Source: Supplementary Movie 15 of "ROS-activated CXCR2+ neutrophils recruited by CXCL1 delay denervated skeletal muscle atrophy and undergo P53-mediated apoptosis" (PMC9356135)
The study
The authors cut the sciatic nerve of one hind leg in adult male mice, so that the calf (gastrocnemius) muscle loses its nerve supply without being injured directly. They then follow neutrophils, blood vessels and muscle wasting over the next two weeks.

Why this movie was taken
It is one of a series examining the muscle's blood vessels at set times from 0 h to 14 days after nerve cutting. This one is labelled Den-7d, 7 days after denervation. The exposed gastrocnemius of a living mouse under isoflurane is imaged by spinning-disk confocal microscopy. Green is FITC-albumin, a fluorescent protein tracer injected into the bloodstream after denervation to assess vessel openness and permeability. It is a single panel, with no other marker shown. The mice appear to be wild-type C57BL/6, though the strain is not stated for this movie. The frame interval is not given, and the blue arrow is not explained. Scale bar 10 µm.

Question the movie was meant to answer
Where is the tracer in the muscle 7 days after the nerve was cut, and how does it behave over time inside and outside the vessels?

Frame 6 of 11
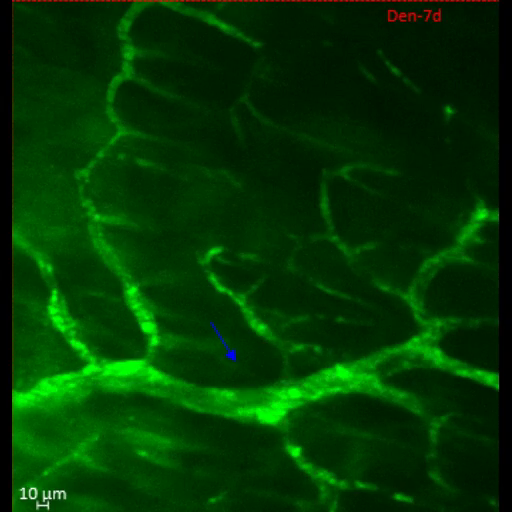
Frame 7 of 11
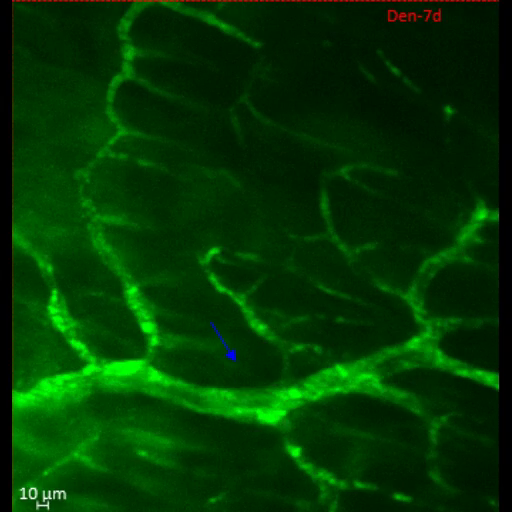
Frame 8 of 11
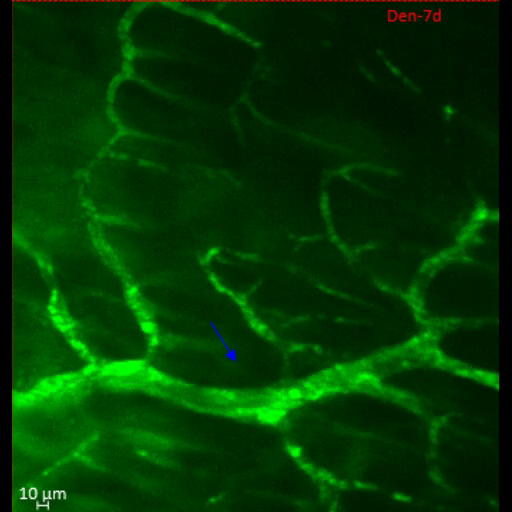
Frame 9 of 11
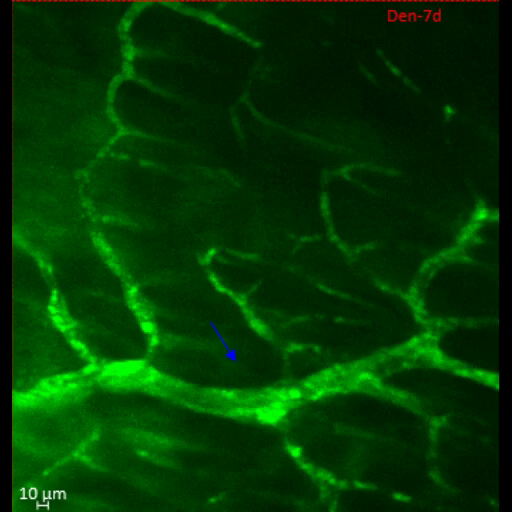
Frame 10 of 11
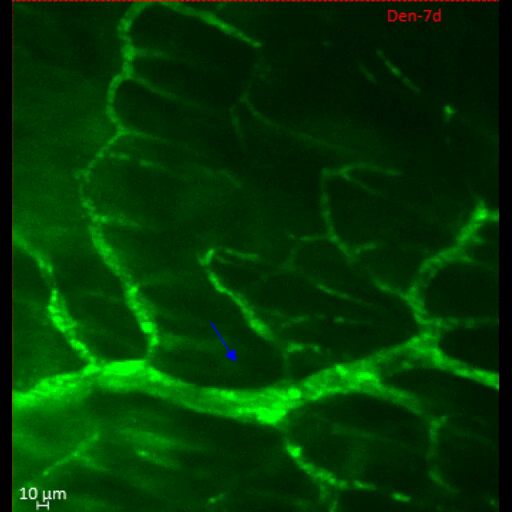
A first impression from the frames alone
A tracer-free column crosses a capillary link, which then refills: an apparently missing capillary was open. Seen: tracer advances from the neighbour and turns the bend while the middle of the link and then the stub at the arrow-side branch go dark. By frame 11 the route is almost continuous. Known: blood cells exclude plasma tracer. Inference: the dark stretch is a moving column of cells. By eye it spans a few tens of µm, too long for one rounded leukocyte, so a red-cell train, possibly behind a slow leukocyte, is likelier. Counting filled capillaries in one frame of a denervated muscle could therefore mistake cell-filled capillaries for capillary loss.

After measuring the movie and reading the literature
Blood cells creep through a capillary, hiding it
In one denervated mouse calf muscle, one tiny vessel that looks broken in 10 of 11 frames is an open capillary in which short dark gaps, probably blood cells that exclude the dye, wait, creep forward and leave; this is ordinary stop-and-go capillary flow.

What cannot be tested comes first: the movie has no endothelial, red-cell or neutrophil label and no depth stack, so neither the open lumen during the dark phase nor the identity of the dark bodies is proven. The case is one link, in one field, in one movie.

That link looks interrupted in 10 of 11 frames, then fills along its whole length in frame 11. The first reader's observation stands, with two corrections. The gaps are there from frame 1; what starts around frame 6 is faster movement. And there is no single long column: there are at least three gaps, about 5 to 21 µm long (perhaps 15-20% more, as scale bar and registration disagree). The long dark stretch in frames 8-9 is two gaps separated by dye at a side junction.

The order of events favours moving cells. One gap shifts around the bend; the middle gap's front advances; the bright arrow-side stub darkens in frame 10 as its junction dims, then refills. Shuffling frames rarely reproduces the directed travel (p = 0.028; stub p = 0.002), but the first piece alone is not significant and one of four tissue paths reached p = 0.047, so this test is modest support. Drift is 0.05 px and a neighbouring capillary holds steady, so focus is unlikely. A reopening constriction would not send darkness into an already filled stub, though the middle gap's long standstill is its best argument. A single deformed leukocyte is not excluded.

Similar diagonal tracks appear in one branch of the movie labelled 1 d, but the same link's stub there shows none, and it is the same field as the 7 d movie, so not an independent sample. Passages searched mention no repeat imaging; longitudinal imaging or a label mix-up both fit. The 0 h, 3 d and 14 d movies cannot act as controls.

The wider inference, mistaking filled-with-cells for lost, holds for this link but is small across the field: 1-4% of thin length was dark per frame, and three of the four or five affected segments were this link. Only 1 of 24 other segments showed directed travel, no more than chance. The paper, in Fig. 3 and text, reports patent vessels and counts no capillaries here.

The phenomenon is known: in healthy rat muscle about 10% of capillaries flow intermittently and 5% are stopped (PMC7064932; compare PMC8087980), and red-cell shadows in plasma dye are how brain stalls are scored (PMC10495839). Nothing here ties the event to denervation. Low interest; the shared field behind two day labels deserves an author query.

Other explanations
Focus or tissue movement (about 3%): against, drift 0.05 px, steady neighbouring capillary, opposite changes in adjacent stretches of one vessel; no z-stack to exclude it outright. Collapsed or pericyte-constricted segment opening as the main cause (about 5%): for, the middle gap is nearly stationary in frames 1-7 and no endothelial label exists; against, its front then advances and a previously bright stub darkens before the link fills. New sprout (below 1%): most of the link holds tracer at some earlier frame. Noise, compression or splicing (about 1%): change is many times tissue SD 1.6 over several frames. Within the cell explanation, a neutrophil in at least one gap is possible (a guess of 20-25%), untestable here.

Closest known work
Nearest: PMC7064932 (opened), rat EDL intravital video: at baseline about 10% of capillaries had intermittent and about 5% stopped red-cell flow, in healthy muscle, with space-time images. Same: stop-and-go flow in muscle capillaries. Differs: rat, innervated, no fluorescent plasma tracer; it notes plasma-only capillaries cannot be consistently detected, the mirror of the present bias. PMC8087980 (opened): resting rat spinotrapezius, about 85% of capillaries support continuous red-cell flow; stopped for at least 10 s scored non-flowing. PMC10495839 (opened): mouse cortex, stalls scored as stationary red-cell shadows over at least two frames; same optical logic, other organ. PMC12340613, PMC8962364 (not opened; abstracts): transient brain capillary stalls. Left as new: only one example in a muscle labelled denervated, seen with an albumin tracer. Searches for denervated-muscle capillary flow returned no direct equivalent.

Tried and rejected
Field-wide counting bias: of 48-58 thin segments, typically 1-3 per frame (0 in frame 11) had at least 25% of length dark; 4-5 ever did, three of them pieces of this link; 1-4% of thin length was dark per frame. Total skeleton length per frame was close to that of the maximum projection. So the proposed undercount is real for this link but small here; the same detector finds the link, but misses never-filled capillaries. Directed travel elsewhere: 1 of 24 off-link thin segments (near 326,204, the neighbour vessel, p = 0.032), no more than chance; the strongly fluctuating hook (239,254) gave p = 0.07. Eleven frames give little power. First mapping of the stub into M13 missed the vessel; on a traced path it dims around frame 25 over its length with no directed travel (p = 0.57), so it is not counted. M16 has 192 of 300 near-identical consecutive frames.

